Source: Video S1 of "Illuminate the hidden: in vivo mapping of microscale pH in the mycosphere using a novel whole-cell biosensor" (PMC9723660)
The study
The authors engineered the cyanobacterium Synechocystis sp. PCC6803 to carry the ratiometric pH-sensitive GFP variant pHluorin2 in its periplasm, and use single immobilised cells to report the pH of their surroundings while hyphae of the fungus Coprionopsis cinerea grow over an agarose pad.

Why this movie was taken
It is the control microcosm with bioreporter cells but no fungal inoculum. The cells lie between the pad (unbuffered YBG11 agarose, starting pH 6.9) and the glass bottom of the dish, at 25 °C. The single panel appears to overlay bright-field (grey) with 510 nm emission excited at 475 nm (red) and at 395 nm (blue). The red-to-blue ratio rises as pH falls: by calibration, cells look purple at pH 7, pink at pH 6 and red at pH 5. The field is about 0.4 × 0.8 mm, one frame per hour; the red number is taken to be hours (0 to 47). Scale bar 50 µm.

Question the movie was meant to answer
Do the bioreporter cells themselves affect the pH they report over two days, and how do their signal and appearance behave?

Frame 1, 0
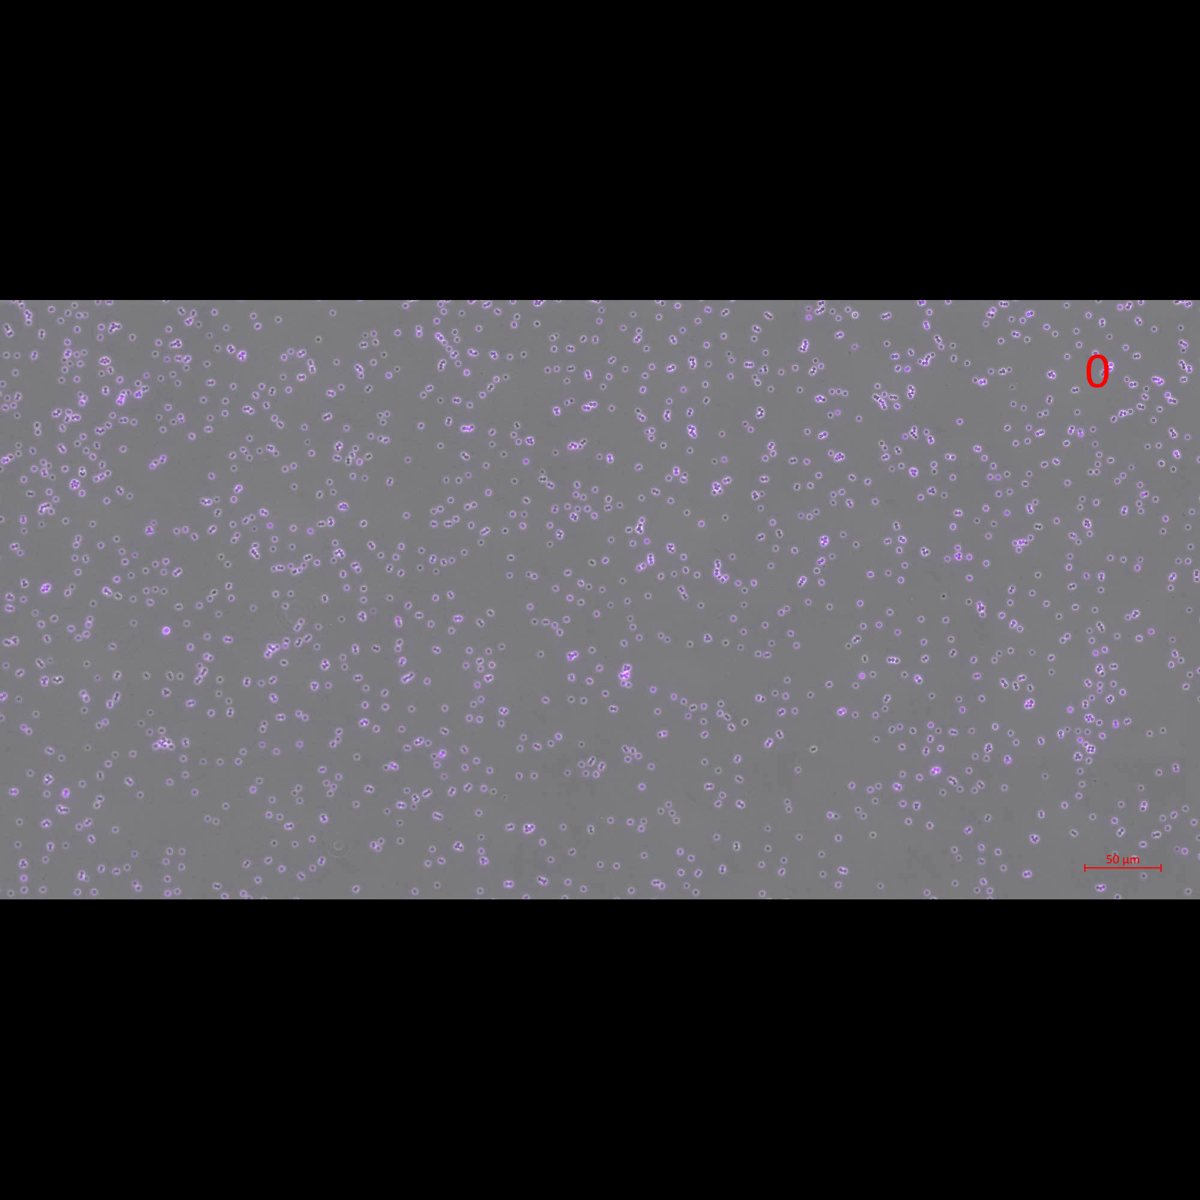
The cells are single *Synechocystis*, immobilised between agarose and glass, each carrying the ratiometric protein pHluorin2 in its periplasm, the space between plasma membrane and outer membrane. Periplasmic pH should follow the surroundings more closely than the better-regulated cytoplasm, because outer-membrane channels let small ions through; in *Synechocystis* three such proteins (Slr1841, Slr1908 and Slr0042) are reported to carry most inorganic ions (PMC8707739). Acid shifts the chromophore from 395 nm towards 475 nm excitation, and the ratio reports this largely independently of how much protein a cell holds.

With no fungus here, any drift should come from the cells, the medium or the reporter itself. The cells could plausibly change their own reading: carbon and nitrate uptake tend to raise external pH, whereas respiratory CO2 lowers it, and the unbuffered pad would resist little.

At hour 0, most cells match the calibration appearance near pH 7, consistent with the pad's starting pH of 6.9, and the ratio is nearly the same across the whole field, so there is no acidic or alkaline patch. Brightness varies widely, from barely fluorescent cells to a few intense ones, probably reflecting unequal reporter content. Singles lie among constricted pairs and clusters of four or so, suggesting that the population was dividing before mounting, although one frame cannot show whether division continues.

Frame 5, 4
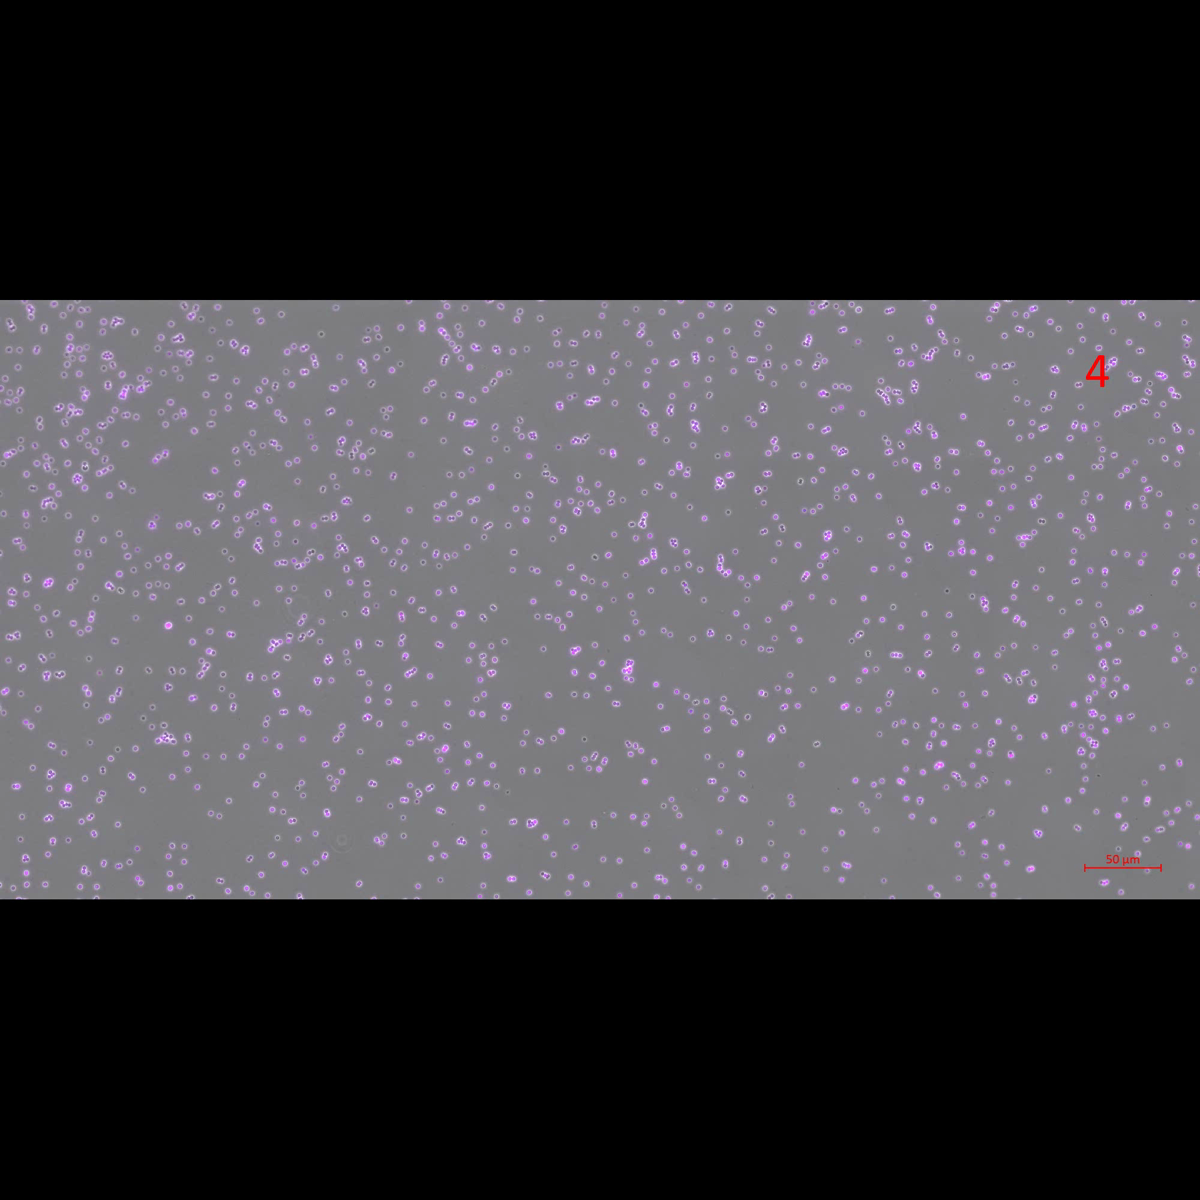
The bioreporters drift towards a more acidic reading during the first four hours, together rather than cell by cell. Their pHluorin2 ratio rises by about 30%, roughly two-thirds of it by hour 2, and it is still climbing at hour 4, although cells remain closer to the pH 7 appearance than to pH 6. Many cells also look brighter under both excitations, which is not itself a pH readout: pH alone should raise one excitation and lower the other, so more reporter per cell or better focus must contribute.

Sparse and crowded parts of the field shift alike, so there is no sign of acid pockets around crowded cells. That does not exonerate the cells: CO2 and small buffer ions diffuse across this field within minutes, so pooled respiratory CO2 would also look uniform. Other possible causes are the thin film equilibrating with the pad and air, or a light-induced change in the chromophore.

The same singles, pairs and clusters persist with no clear new division, unsurprising because *Synechocystis* typically needs many hours to double.

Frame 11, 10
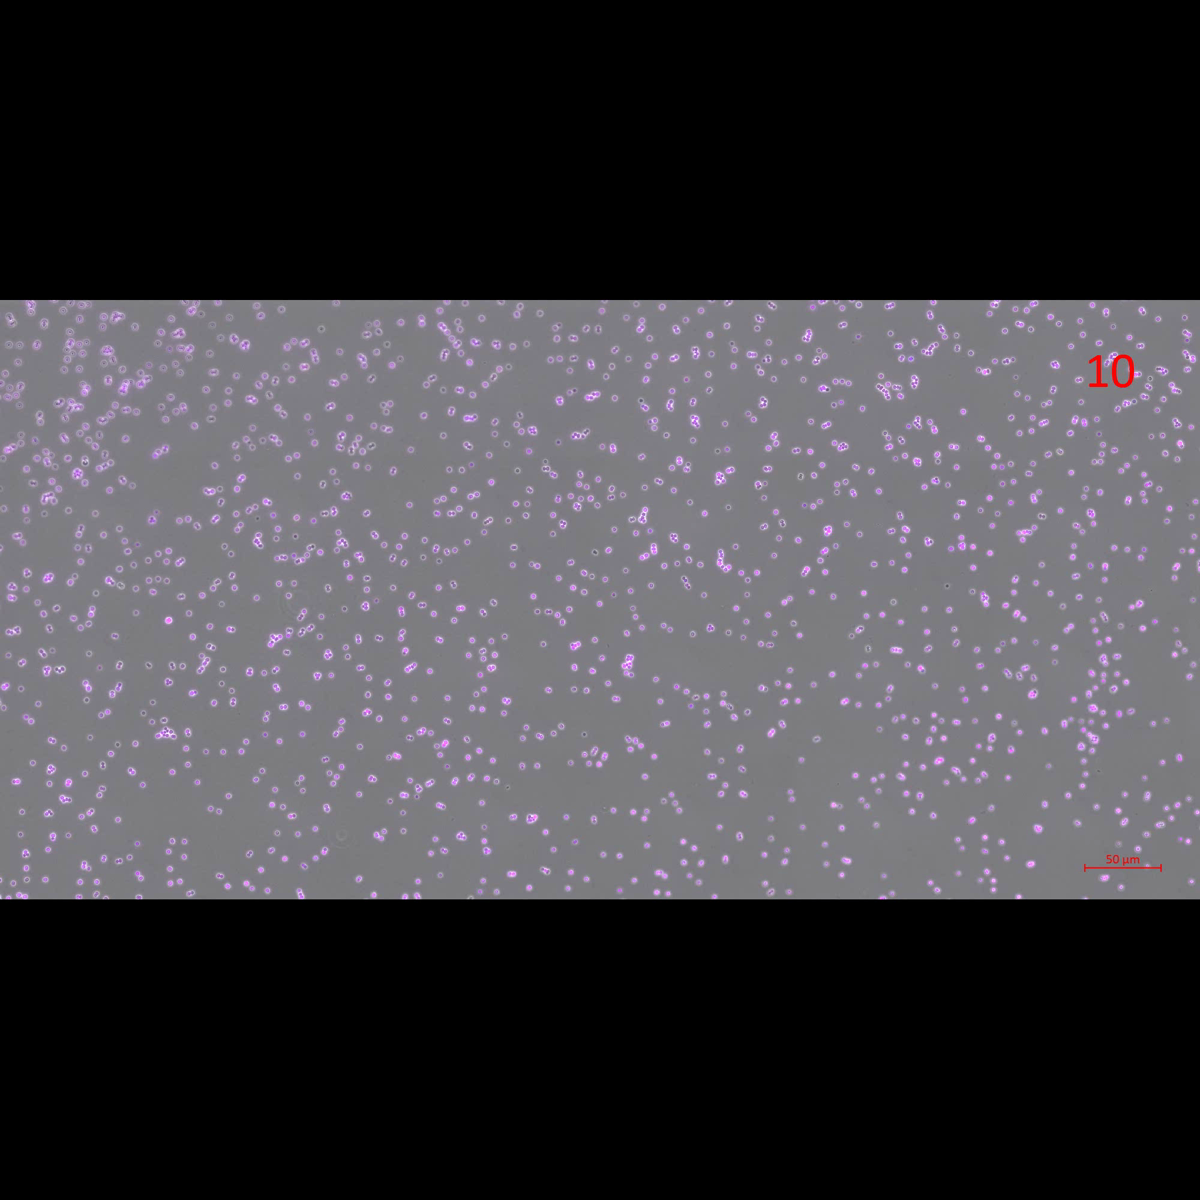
The bioreporters keep drifting towards a more acidic reading between hours 4 and 10, but more slowly. Their pHluorin2 ratio rises by a further 13% or so, with the 475 nm signal growing while the 395 nm signal stays nearly level, which is a true change in the chromophore balance and not just brighter cells. Most cells are still nearer the pH 7 appearance than pH 6. The slowing fits a film approaching a new balance with pad and air better than acid accumulating at a constant rate, but a balance between cellular CO2 release and uptake could look the same.

All parts of the field move together, and cells in clusters shift by about the same amount as isolated ones, so crowding leaves no local pH signature of its own. The cells toward one edge and corner lose their dark centres and look filled, as a region, probably because the pad is settling or drying and tilting them out of focus; I would not read this as a local acid patch.

The same singles and pairs stay in place, with no division I can identify confidently, so growth is slow.

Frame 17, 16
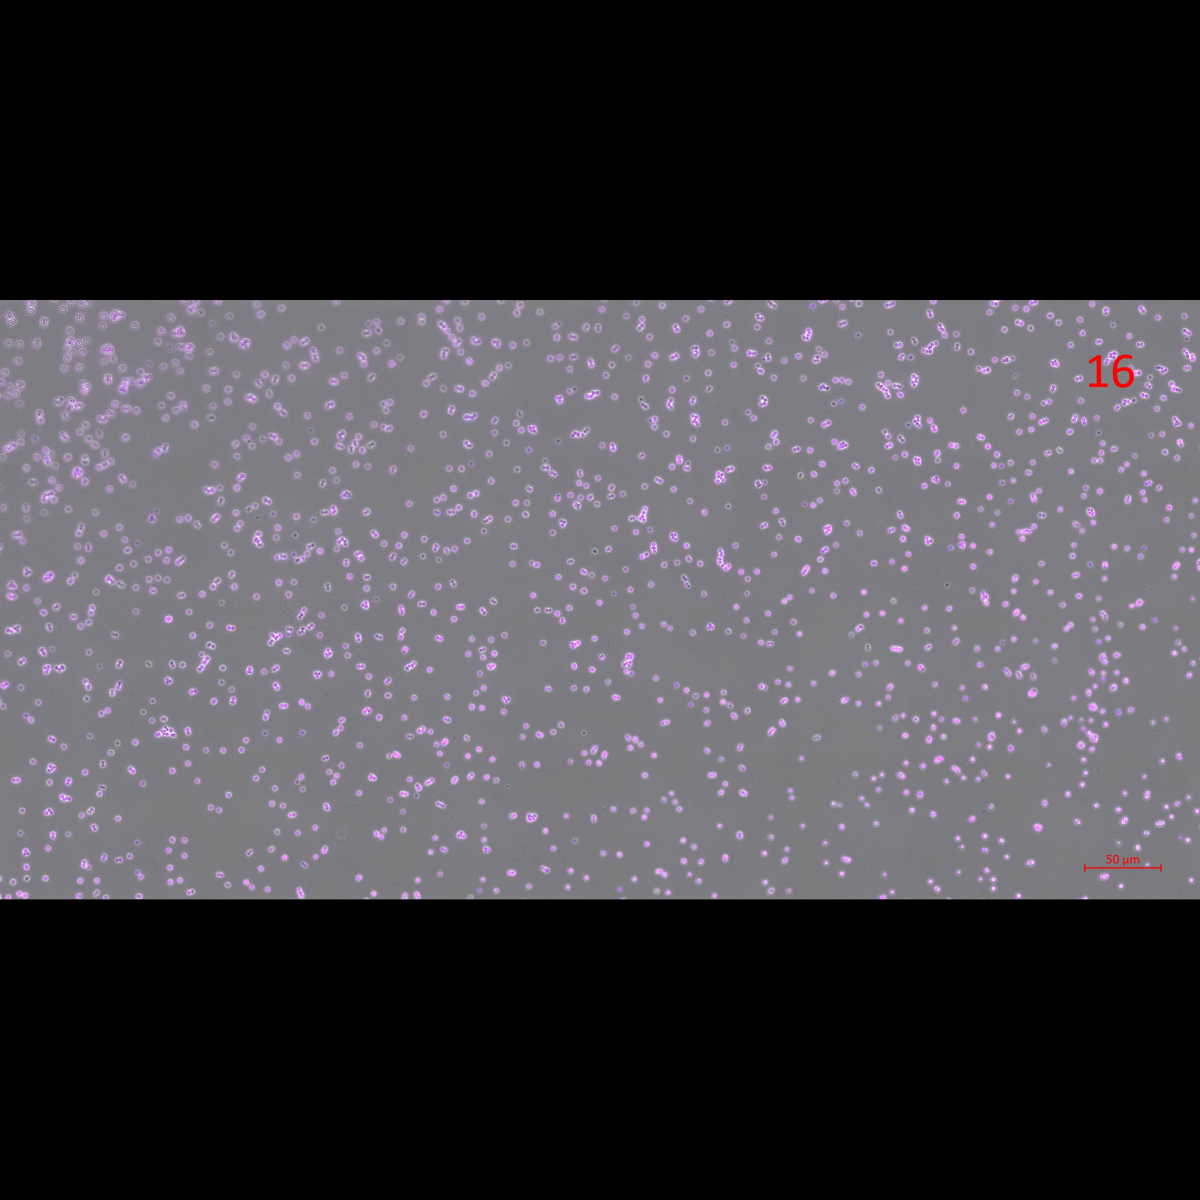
The bioreporters are still drifting slowly towards a more acidic reading between hours 10 and 16. Their pHluorin2 ratio climbs by about 7%, well above the variation from one hour to the next, because the 475 nm signal keeps rising while the 395 nm signal does not. The rate has roughly halved since the previous interval, so the system is relaxing towards a plateau with a time constant near eight hours. That is slow compared with the minutes small ions need to cross the field, so the pace probably reflects something larger or slower, such as CO2 exchange through the whole pad and headspace, or the cells' own changing metabolism.

A minority of cells look shifted back towards 395 nm excitation beside their neighbours. Most of the strongest cases are losing fluorescence: in one fading group both signals fall by a third or more during these hours and the ratio drops while it rises in the others. Cells micrometres apart share nearly the same medium, so this probably reflects a dwindling reporter seen over cell background, not alkaline spots.

Clear division is still hard to identify. Cells blur into broad rings in one corner but shrink to bright points in the opposite one, supporting a tilted focal plane rather than regional changes in cell size or pH.

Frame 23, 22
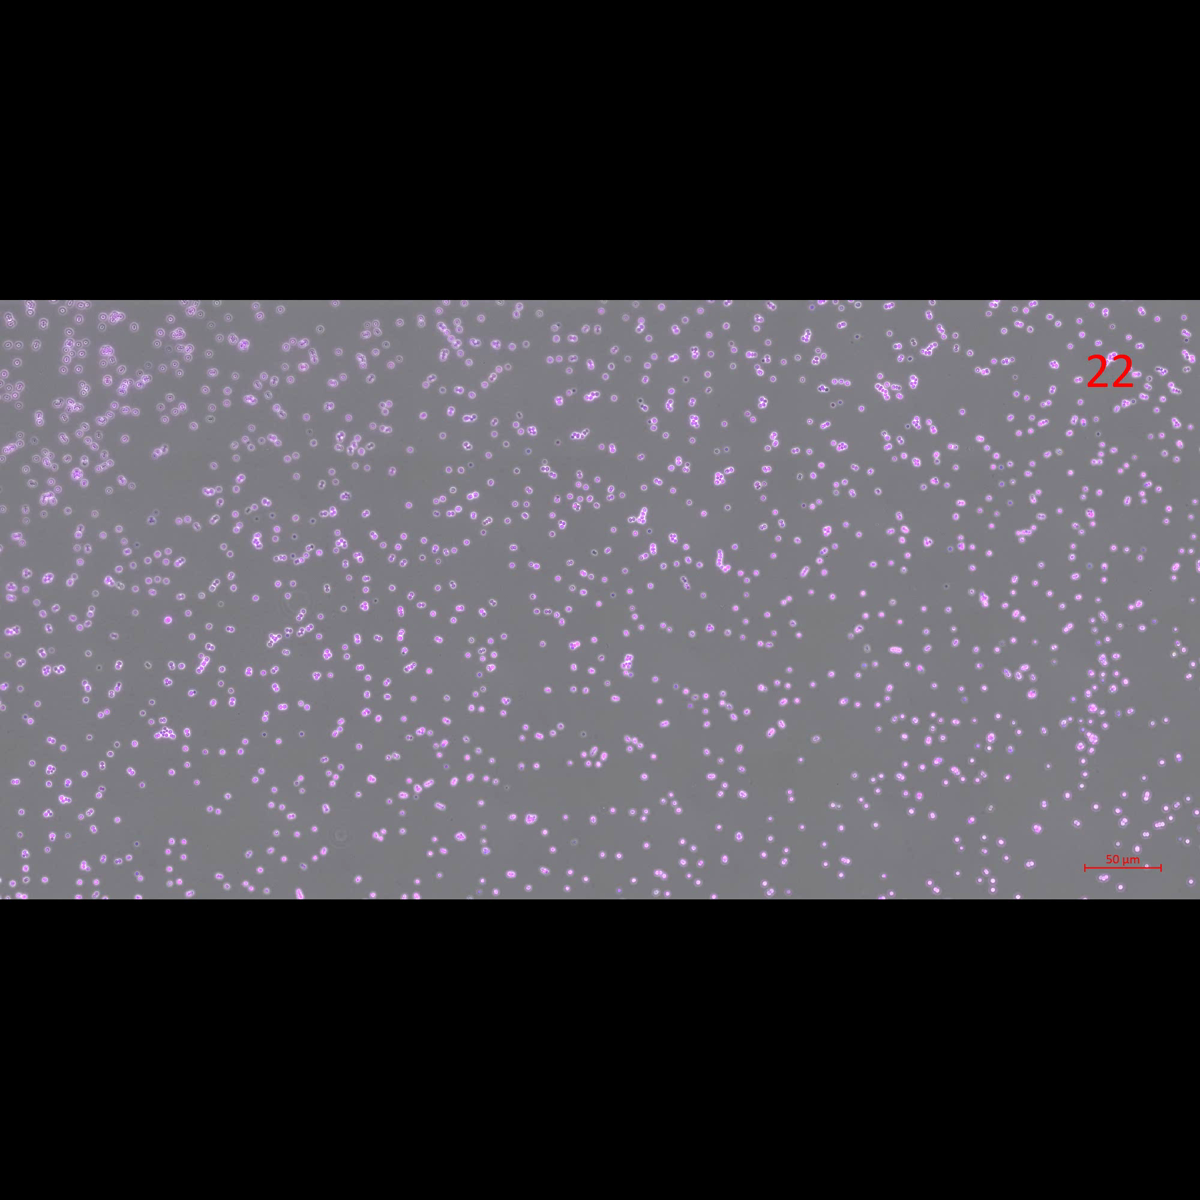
The bioreporters are reaching their plateau. Between hours 16 and 22 the pHluorin2 ratio rises only about 4% more, so proton release and uptake by the cells now nearly cancel, or are too small to move the film and the much larger pad behind it.

The population splits in its fluorescence. Most cells grow brighter: the typical isolated cell now emits about 1.3 times its early signal summed over both excitations. Nearly a day of hourly exposures has therefore not bleached the reporter, and cells are probably still making it. A minority goes the other way. About 6% of isolated cells have fallen below half their early signal, up from 2% at hour 16, each on its own schedule beside neighbours that brighten. In some, signal drops within an hour or two while the outline stays; in others, both the signal and the bright rim around the cell fade over several hours. Loss of a periplasmic protein suggests a breached outer membrane or a dying cell, though no viability marker is present.

Pairs and clusters look slightly larger, and clear division remains rare. Toward one corner, cells shrink further to whitish points as the focal tilt grows; bright-field light focused by the cells contaminates their apparent ratio, so the better-focused cells are the safer pH readout.

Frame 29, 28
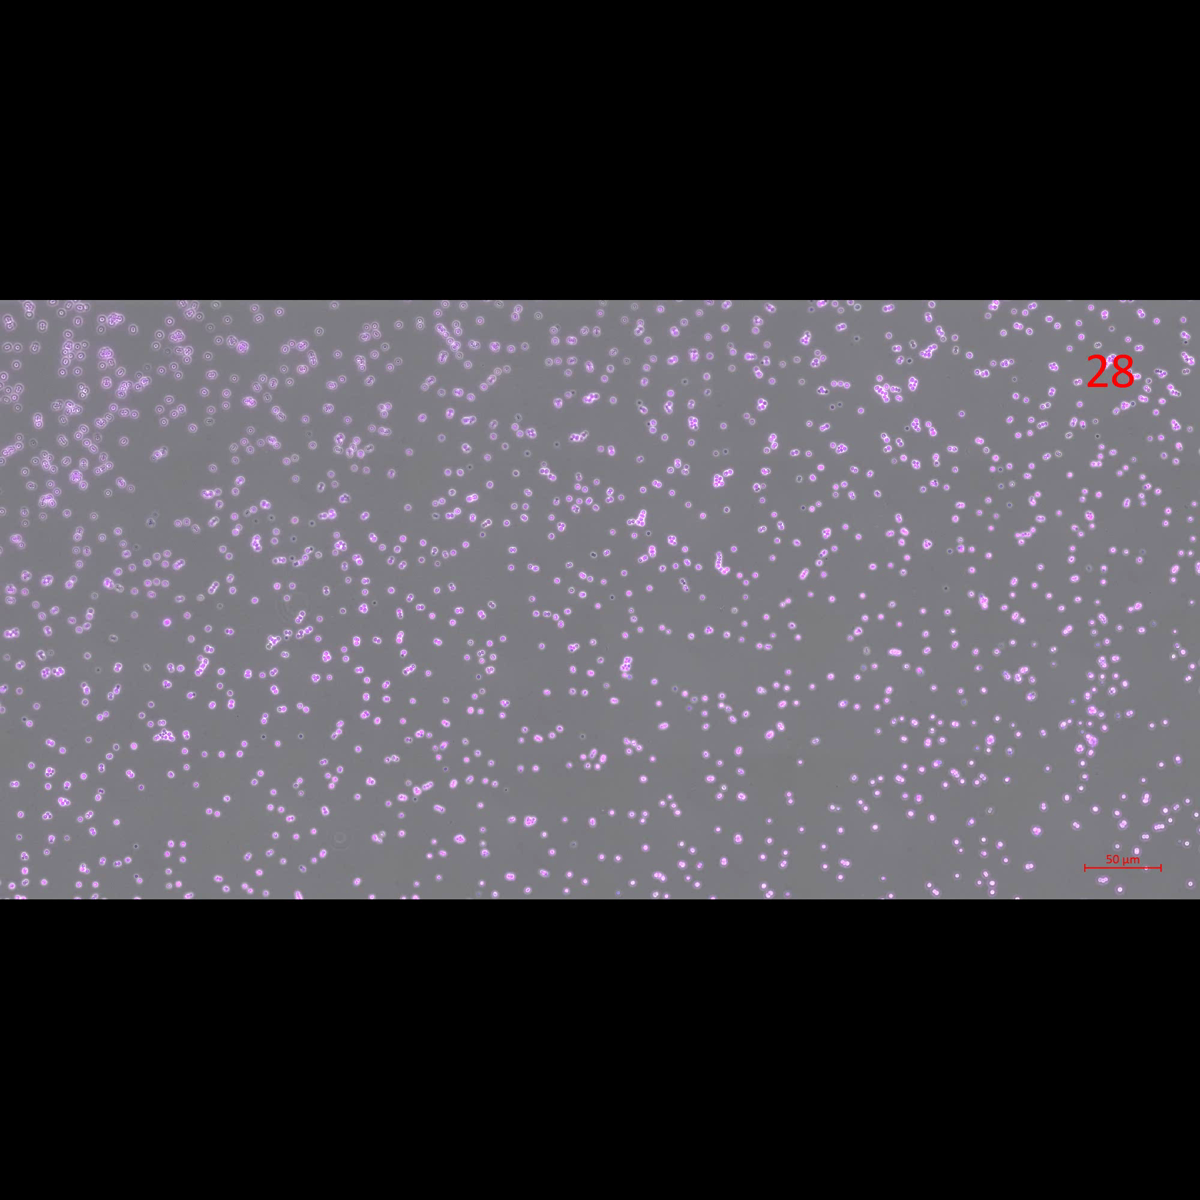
The bioreporters settle onto their acidic plateau: from hours 22 to 28 the pHluorin2 ratio rises by only about 2%. The record now exceeds one day and shows one smooth approach to a plateau, with no daily rise and fall. Any rhythm in the balance of photosynthesis and respiration is therefore absent, or too small to move the film's pH visibly. The illumination between exposures is not given, though a later microfluidic study with this strain kept its microcosms dark between images (PMC9224906), so this does not test the cells' circadian clock.

Cells that began dim do not all stay dim. The dimmest tenth of isolated cells that were already fluorescent early on now carry about 2.4 times their early signal, so reporter is being made, or matured, after mounting. The scattered non-fluorescent cells are mostly not these late starters: many were bright at first and have lost both their signal and their bright rim, as expected of dying or emptied cells. About 7% of isolated cells are now below half their early signal.

Some surviving cells are growing: a few round singles have become oval and pairs are slightly larger. Stronger ringing around cells in the out-of-focus corner is increasing defocus, not swelling.

